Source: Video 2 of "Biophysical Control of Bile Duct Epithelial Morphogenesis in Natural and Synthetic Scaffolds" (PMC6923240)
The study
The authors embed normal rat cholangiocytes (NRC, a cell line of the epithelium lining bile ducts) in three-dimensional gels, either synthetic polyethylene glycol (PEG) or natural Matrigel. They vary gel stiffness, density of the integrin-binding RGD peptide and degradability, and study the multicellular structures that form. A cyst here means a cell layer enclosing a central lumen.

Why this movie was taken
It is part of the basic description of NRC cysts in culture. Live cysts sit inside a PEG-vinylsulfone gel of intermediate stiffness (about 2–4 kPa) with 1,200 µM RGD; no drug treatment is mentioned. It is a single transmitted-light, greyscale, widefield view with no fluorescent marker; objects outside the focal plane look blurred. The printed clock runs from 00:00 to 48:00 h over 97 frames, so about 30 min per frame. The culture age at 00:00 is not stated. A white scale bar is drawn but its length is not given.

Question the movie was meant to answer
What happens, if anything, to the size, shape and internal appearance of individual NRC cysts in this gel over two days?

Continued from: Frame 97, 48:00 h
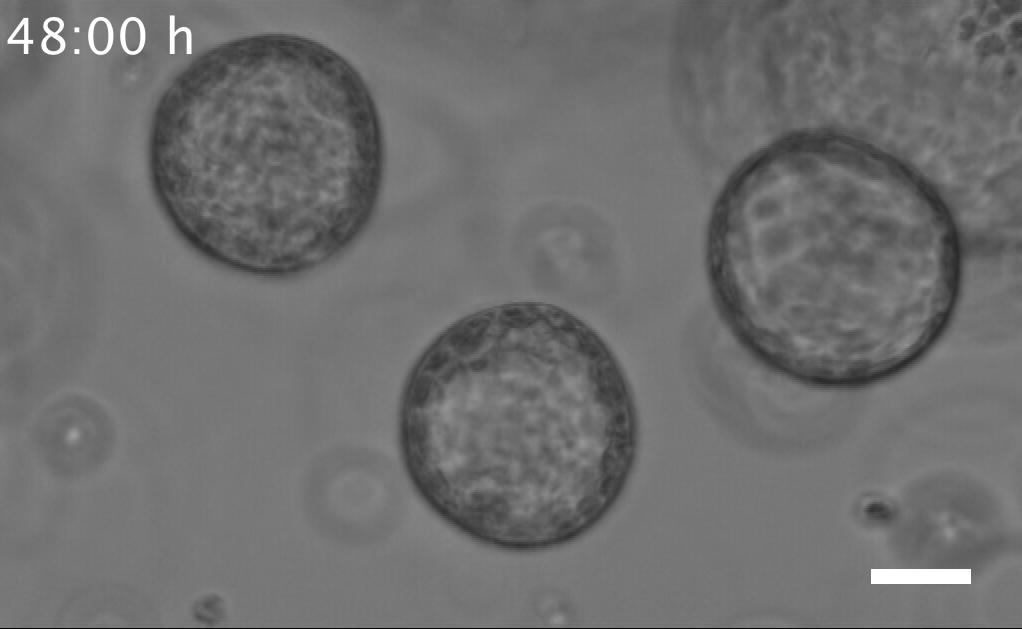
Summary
Each cyst is probably a closed cholangiocyte sheet around a fluid-filled lumen. This movie never resolves the lumen clearly, but the paper's nuclear-labelled stack (Movie S1) of ten-day NRC cysts in PEG gel with the same RGD dose shows one shell of nuclei around a hollow interior. Net secretion would inflate it, cell division could add wall, and epithelial tension and the elastic PEG network would resist; the label-free movie cannot separate these contributions. By 07:30 the separate cyst and the one beside the giant had clearly enlarged, while the cyst with wall bodies lagged. The cyst beside the giant lost about 2.6% in diameter between 11:30 and 12:00, recovering by 14:30, and nearly 9% (a quarter of its volume) between 28:30 and 29:00, recovering over about eleven hours. The separate cyst deflated more slowly, from 16:30 to 21:00, losing about 14% in diameter, then refilled and passed its former size by about 31:00. Leakage through a temporary opening followed by resealing is the likeliest explanation, especially for the sudden losses, but no breach is visible. By 48:00 diameters had grown by about 55–60% beside the giant, 27% for the separate cyst and 14% for the third.

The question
The movie answers partly. It is clear on size and shape: the three in-focus cysts all enlarge (00:00 versus 48:00), roughly fourfold, twofold and one-and-a-half-fold in volume if spherical, and the giant's visible margin also moves outward. They stay closed and nearly round without invading the gel, apart from slight flattening toward the giant. Growth is not steady: the separate cyst is smaller at 24:00 than at its peak at 16:30, but larger again by 31:00. Internal appearance is less certain. Wall thickness and cell pattern change, and the wall bodies slide, dim and are replaced by a pale streak at the same site, but focus affects all of these. No cyst visibly rotates as a whole. Three cysts, with the giant only partly in view, cannot represent the population, and the movie does not test gel properties.

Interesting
First, deflation and recovery occur in two cysts, twice in one of them, at different times and speeds: within half an hour beside the giant, over four and a half hours in the separate cyst. This could mean that pressure periodically opens junctions, by a large gap or a small one, which then reseal. Pancreas and cholangiocarcinoma organoids also inflate and suddenly collapse, which a model explains by rupture when pressure outpaces added wall [PMC7903752]. I am confident of the size changes, fairly confident of a leak for the sudden losses, less so for the slow one. Lumen-trapped fluorescent dextran with labelled ZO-1 would distinguish leakage from reabsorption; blocking secretion should slow refilling.

Second, the smallest of the three cysts grows most despite leaking twice, and the initially largest of the three grows least and shows no clear leak. In those organoids, too, small ones collapse more often than large ones [PMC7903752]. Here, however, the separate cyst had reached the third cyst's size when it deflated, so size alone is not enough; secretion rate, division rate or the giant neighbour may matter. With three cysts, confidence is low. Tracking many isolated and touching cysts, with a nuclear label to count cells, would test this and separate division from stretch.

Third, rounded bodies persist for hours in the slowest-growing cyst's wall, slide along it during the first day, and leave a pale streak there that is still faintly visible at 48:00. They could be vacuoles, trapped fluid or retained dying cells. Their persistence is fairly certain; their identity, whether the streak is the same body, and any link to growth are not. Membrane and caspase reporters with confocal imaging would test this.

